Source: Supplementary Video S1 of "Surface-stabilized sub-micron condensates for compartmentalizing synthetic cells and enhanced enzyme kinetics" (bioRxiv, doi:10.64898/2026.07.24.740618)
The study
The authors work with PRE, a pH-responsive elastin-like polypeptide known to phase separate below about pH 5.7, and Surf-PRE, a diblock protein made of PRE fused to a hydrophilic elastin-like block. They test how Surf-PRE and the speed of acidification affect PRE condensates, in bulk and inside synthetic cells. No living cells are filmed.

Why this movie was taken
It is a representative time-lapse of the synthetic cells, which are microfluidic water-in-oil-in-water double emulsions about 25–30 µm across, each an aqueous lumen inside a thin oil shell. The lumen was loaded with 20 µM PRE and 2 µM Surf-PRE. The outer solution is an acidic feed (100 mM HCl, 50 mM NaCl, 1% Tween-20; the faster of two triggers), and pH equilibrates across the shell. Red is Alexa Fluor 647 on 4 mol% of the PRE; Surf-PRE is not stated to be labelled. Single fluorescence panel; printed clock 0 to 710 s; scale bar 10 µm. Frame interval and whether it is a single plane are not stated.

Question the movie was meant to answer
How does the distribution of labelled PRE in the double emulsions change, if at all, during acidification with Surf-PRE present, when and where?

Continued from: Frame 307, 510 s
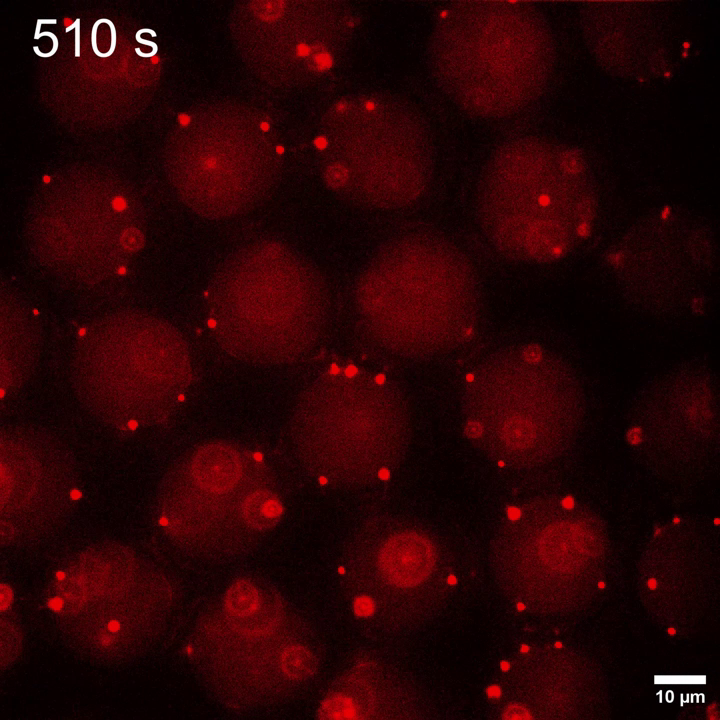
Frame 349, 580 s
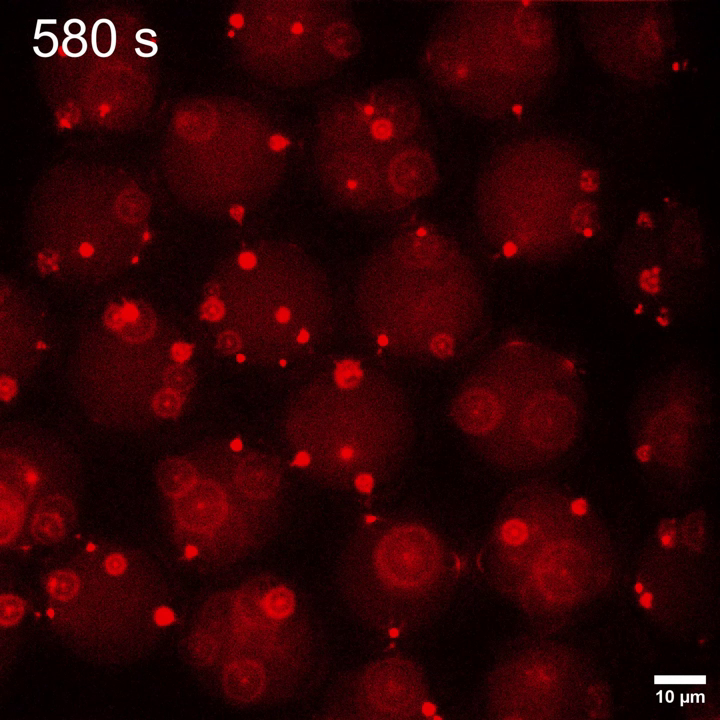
PRE condensates keep growing and moving in all lumens. The two central lumens that looked brighter at 510 s each show several condensates now, some about 3 µm or more. Both had carried smaller ones for well over a minute, so this is growth and movement into view, not a late start. The glow between condensates is lower than at 510 s in many lumens, though unevenly. That supports transfer of dissolved PRE into condensates, although bleaching and focus contribute. Diameters show no consistent change.

A close pair on one lumen's boundary was replaced within 10 s, at 520 s, by a lobed body about 4–5 µm across. It is a weak fusion candidate: the pair, about 2 µm each, held too little material to build it, and only a body under 3 µm was seen there at 560–570 s before a large one returned at 580 s. Condensates moving through focus, or overlapping at different heights, explain this better. A touching pair in an early lumen at 560 s is equally ambiguous, so Surf-PRE's effect on fusion stays open.

Not all condensates keep roaming: one broad, ringed body has held its place over a lumen's centre throughout, probably a large condensate settled out of focus. Thin arcs at adjoining shells could be wetting, but refraction by the oil is likelier.

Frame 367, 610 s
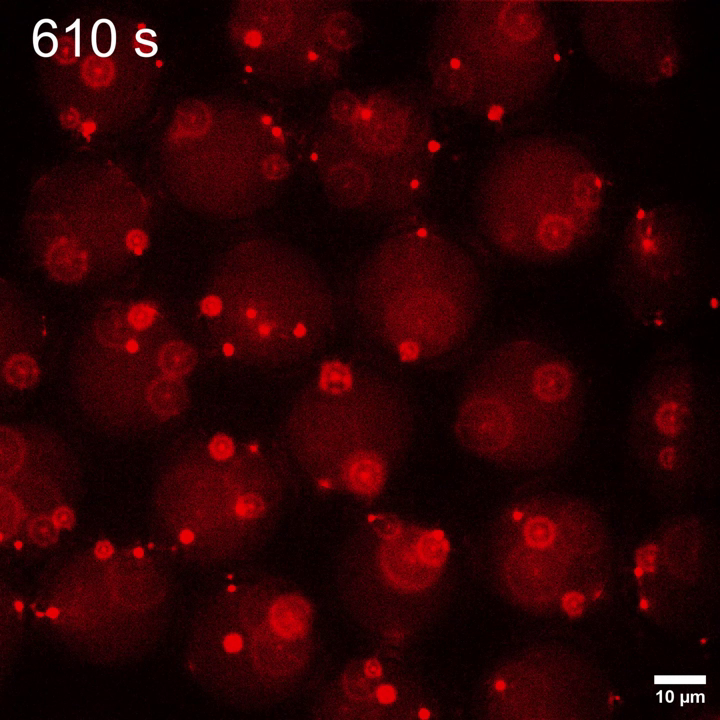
PRE condensates are now mostly moving and perhaps pairing up, with little evidence of new condensation. Lumens keep their approximate diameter and show no consistent further dimming, and the larger sharp condensates remain about 3–4 µm, so transfer of PRE from solution has probably slowed. Individual condensates shift by a few micrometres per 10 s, about what Brownian motion predicts for a 3 µm sphere in watery fluid, so crowding or gelation has not visibly stiffened the lumen.

In a central lumen, a boundary body already 3.5–4 µm across at 580–590 s looks elongated at 600 s, then broad and rounder at 610 s, about 2 µm further in. That sequence would fit fusion with a smaller neighbour followed by rounding, though overlap and then defocus could give the same outlines. Elsewhere, two adjoining ringed condensates stay distinct from 600 to 610 s, but may lie at different heights, so Surf-PRE's influence on fusion remains unresolved. Another condensate goes from ringed to sharp to ringed again, strengthening the defocus explanation over hollow structures.

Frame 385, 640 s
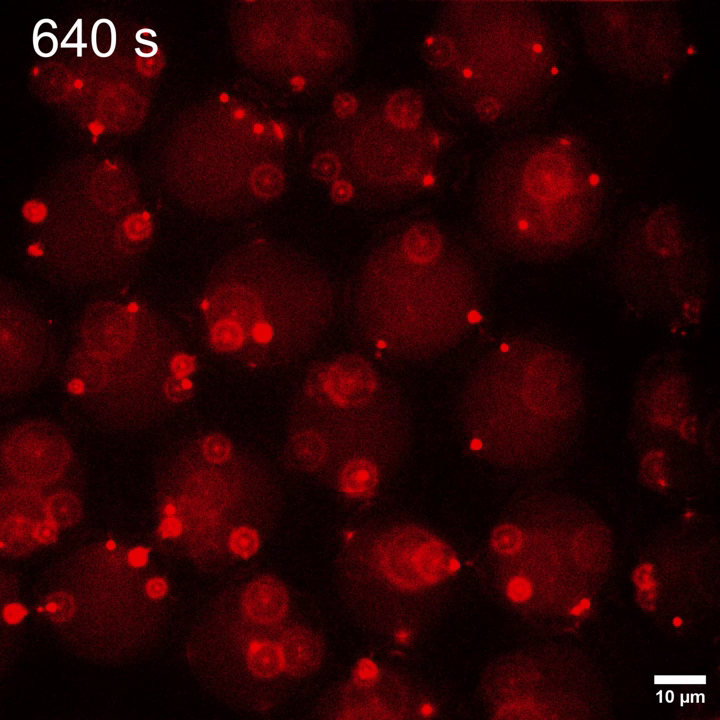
PRE condensates keep rearranging inside intact lumens, with little sign of further bulk demixing: diameters are roughly steady and the residual glow shows no consistent dimming. The largest sharp condensates are still about 4 µm, as they have been since about 540 s, so further coarsening is not resolved. These sizes are probably overestimates, because the bodies saturate the image and blur: one 4 µm sphere fills about 0.4% of a lumen, so at an enrichment of several hundredfold it alone would need all of the PRE. With several such bodies and some glow remaining, either they are smaller than they look or they are less enriched than I supposed.

One condensate of about 4–5 µm is seen by 630 s on the boundary of a lumen where particles first showed around 350 s. A similar one lies roughly 5 µm further along it at 640 s, still compact. A body this size more likely moved into view than formed within 10 s, and its path fits sliding with weak wetting.

In a middle lumen, several small condensates are replaced by an adjoining large pair, but the small ones held too little PRE to build both, so arrival from other heights probably contributes. I should weaken my fusion-then-rounding reading at 610 s: the broad body gives way to small boundary bodies at 620 s, then a broad one returns, which better fits movement through focus. Surf-PRE's effect on fusion remains unresolved.

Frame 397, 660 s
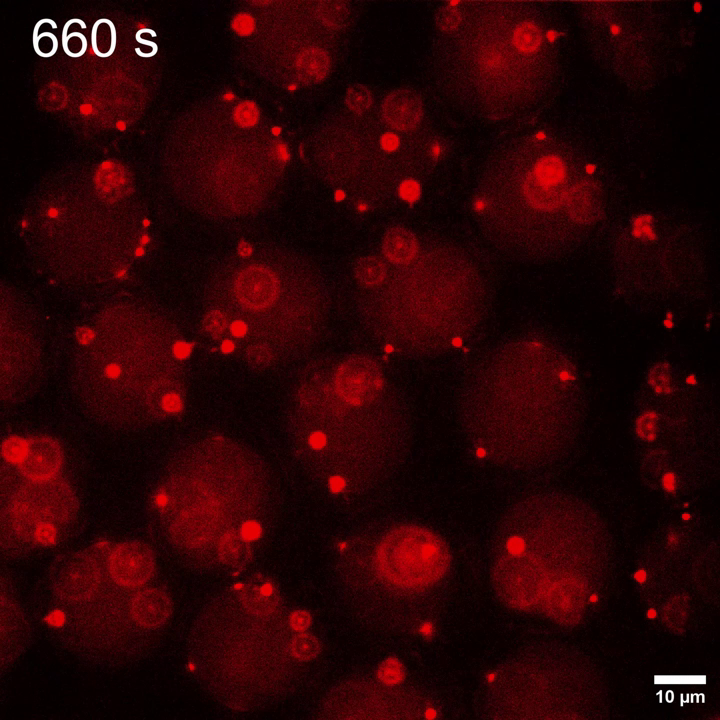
PRE stays in its two-phase state and condensates keep trading places, with no clear sign of further bulk demixing: lumens keep their approximate diameter and residual glow, and the largest sharp condensates remain about 4 µm.

Apparent contacts do not reliably lead to fusion. In a central lumen, a large sharp condensate appears to touch a ringed one at 650 s, but two separate compact bodies lie there at 660 s. The adjoining large pair from my last note overlaps at 650 s, then gives way to several smaller bodies. Such pairs probably lay at different heights, although contact without fusion, perhaps aided by Surf-PRE, is possible.

At one boundary, a 2 µm condensate is replaced by a 4 µm one within 10 s. That needs about eight times the volume, so arrival from another height, or fusion, is likelier than uptake of dissolved PRE.

Small separate condensates line the boundary of the lumen that held the sliding 4–5 µm body at 640 s, and that large body is no longer in view there. Condensates of very different size therefore probably coexist in one lumen, coarsening is incomplete and wetting remains weak.

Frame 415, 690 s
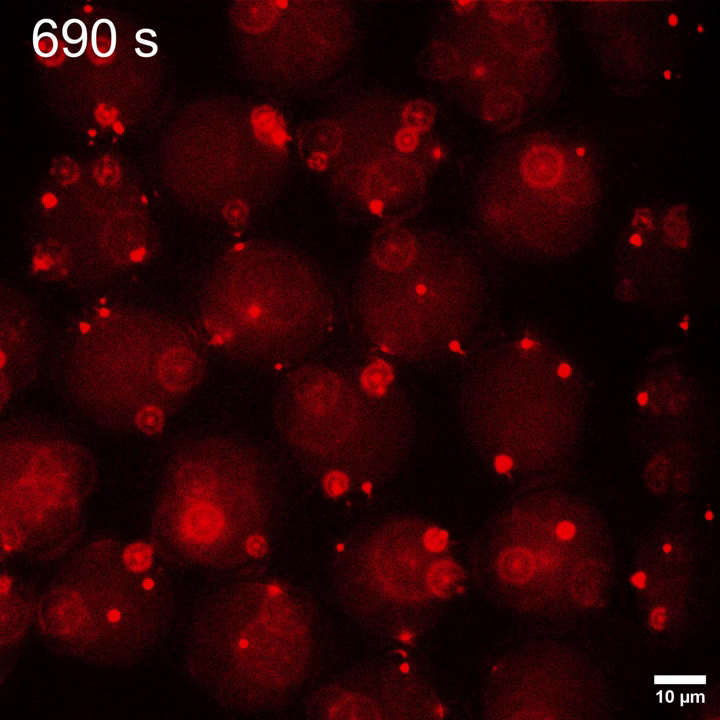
PRE stays in the same two-phase state, with mobile condensates in intact lumens and no clear further demixing. Lumens keep their approximate diameter and residual glow, and sharp condensates still reach about 4 µm, so no growth is resolved.

Condensates differ in how freely they move. In one lumen, a compact condensate stays within a few micrometres along the same stretch of boundary throughout. A larger one, about 3.5–4 µm, appears across from it at 680 s and has shifted only about 2 µm by 690 s. Neither spreads, which again fits weak wetting. In another lumen, a sharp condensate at 680 s is succeeded by a broad ringed body about 2 µm away at 690 s, supporting defocus over a hollow structure. A bright, broad ringed body elsewhere fades after 670 s; if it is the one I called settled, it is not permanently fixed.

Elsewhere, small boundary condensates give way to a large lobed body at 690 s. Fusion, adhesion or overlap at different heights could explain it, so Surf-PRE's role remains unresolved.

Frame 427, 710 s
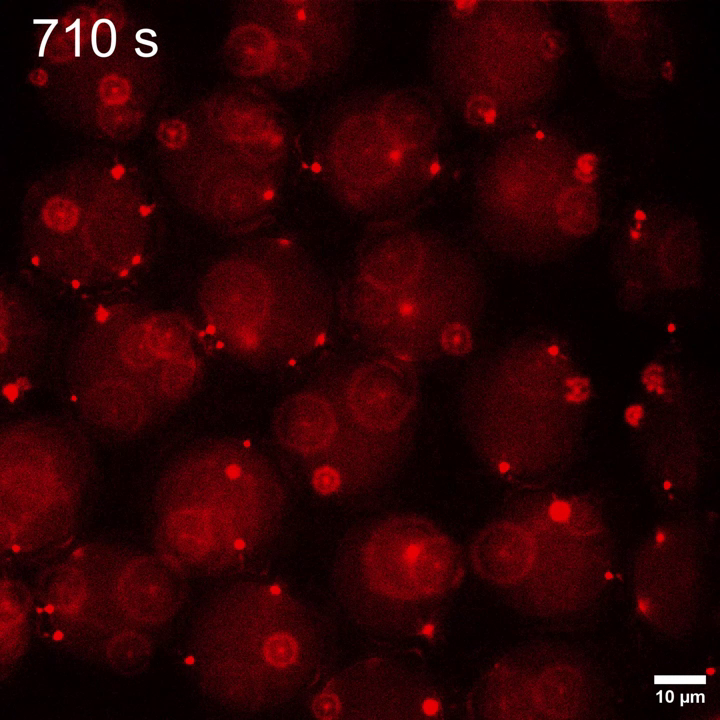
PRE ends the movie still divided between mobile condensates and a dilute phase that fills intact lumens. Diameters and residual glow show no consistent change, and sharp condensates are no larger than the roughly 4 µm seen before, so no further demixing or growth is resolved.

Two condensates change from sharp at 700 s to ringed at 710 s, one in place and one about 2 µm away, which makes hollow structures still less likely. The large lobed body of 690 s blurs into patches rather than rounding into one condensate, so it offers no fusion evidence. In the lumen I followed last time, three boundary condensates barely move from 700 to 710 s, consistent with weak holding at the oil. However, the roughly 4 µm one from 690 s now appears nearer 2 µm, so single apparent diameters are unreliable measures of growth.

About six small condensates line one lumen's edge without spreading. PRE therefore remains as many separate condensates. Surf-PRE may slow their fusion, as amphiphilic proteins do for another condensate [PMC12424167]. Persistence alone is weak evidence, because a PRE-type polypeptide without it took up to 80 minutes to collect into one body per double emulsion [PMC11374812]; testing the idea requires a Surf-PRE-free comparison.

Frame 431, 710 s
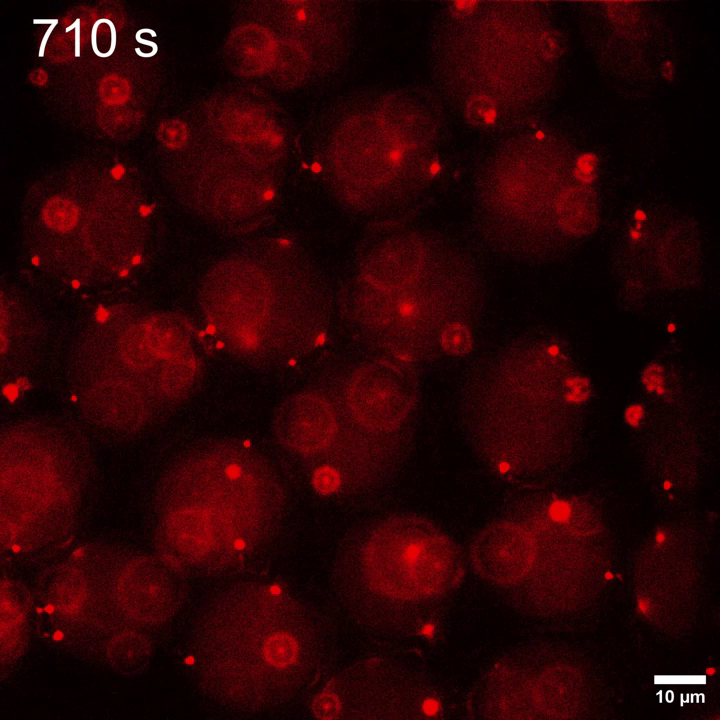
PRE shows no new behaviour here: the clock still reads 710 s and every condensate keeps its exact place and shape. Mobile condensates usually shift within 10 s, so this is almost certainly the same moment held on screen, not evidence that they have gelled or stuck to the oil boundary.

The synthetic cells therefore end as described: intact lumens holding many separate PRE condensates, some at the boundary and others apparently inside, with no continuous coat. Acidification is the likely trigger, although lumen pH is not shown. I should qualify my use of the residual glow as a measure of dissolved PRE, because light from out-of-focus condensates also contributes, so the fraction still in solution remains unknown. The patchy, lobed bodies at some boundaries could be clusters of unfused condensates or distorted images of single ones.

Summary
Each synthetic cell holds dissolved PRE and Surf-PRE in a lumen enclosed by oil. Acid entering across the shell should remove charge from PRE, making its chains prefer one another to water. Labelled PRE was evenly spread at 0 s and stayed so almost everywhere through 200 s, apart from one lumen with boundary particles from about 100 s. Condensates multiplied from about 240 s, first along one side of the group, and appeared through most of the rest between 320 and 390 s in no clear order. The largest sharp ones grew from about 1–1.5 µm at 310 s to 2–2.5 µm at 400 s and about 4 µm by 510–540 s, after which no growth was resolved. The lumens dimmed, but mostly in ways that do not report PRE leaving solution: a slow fade of about 20% by 410 s, equal in lumens with and without condensates, then a loss of roughly a quarter in every lumen at once at 420 s, probably a change of focus or imaging. Modest dimming after that may include depletion. Many condensates kept shifting, appearing ringed when out of focus. Lumens stayed intact and still held several separate condensates at 710 s. Uptake of dissolved PRE and fusion could both explain growth, but no merger was confirmed.

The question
This movie answers the question clearly for PRE redistribution, but only partly for location and not at all for Surf-PRE's role. Labelled PRE goes from uniform (0 s) to punctate: possible first particles in one lumen at 100–170 s, widespread condensates by 400 s, and larger ones by 510–540 s, persisting at 710 s. They begin in different synthetic cells at different times. In-focus condensates concentrate along lumen outlines without forming a continuous coat; others overlap the interior, at uncertain height. How much PRE stays dissolved cannot be read from the glow. Lumen pH is not reported, so acidification is the likely but unmeasured trigger. Amphiphilic proteins slow fusion of another condensate [PMC12424167], but without a Surf-PRE-free comparison or labelled Surf-PRE this movie cannot show whether Surf-PRE limits fusion or coats condensates. Several condensates at 12 minutes are not decisive, since a PRE-type polypeptide without Surf-PRE took up to 80 minutes to collect into one body per double emulsion [PMC11374812].

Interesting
1. Synthetic cells along one side demix first (about 100–290 s); the rest follow at roughly 310–390 s with no relation to distance from that side. Acid may reach that side sooner, while shell-to-shell permeability or chance nucleation sets the order elsewhere. I am confident of the head start but unsure of the cause. A pH dye in the lumens and outer solution, with flow direction reversed, would separate these.

2. In-focus condensates are several times denser at 11–12 µm from lumen centres than in the interior, while many that overlap the interior look ringed and defocused (610, 710 s). If focus is near mid-height, most condensates may sit on the oil boundary all around the lumen, weakly held yet mobile; settling could also contribute. I am moderately confident. Fast z-stacks with tracking, and a different shell surfactant, would test this.

3. Some bright particles seem to lie just beyond lumen outlines, but the lumen's glow falls off gradually, reaching half at about 11.6 µm and background only near 13–14 µm, so most of these fit inside the true boundary. Very few lie further out, and faint specks drifted between synthetic cells already at 0 s. Leakage is therefore not needed, though I cannot exclude a little. Labelling the oil, taking z-stacks and sampling the outer solution for PRE would settle it.

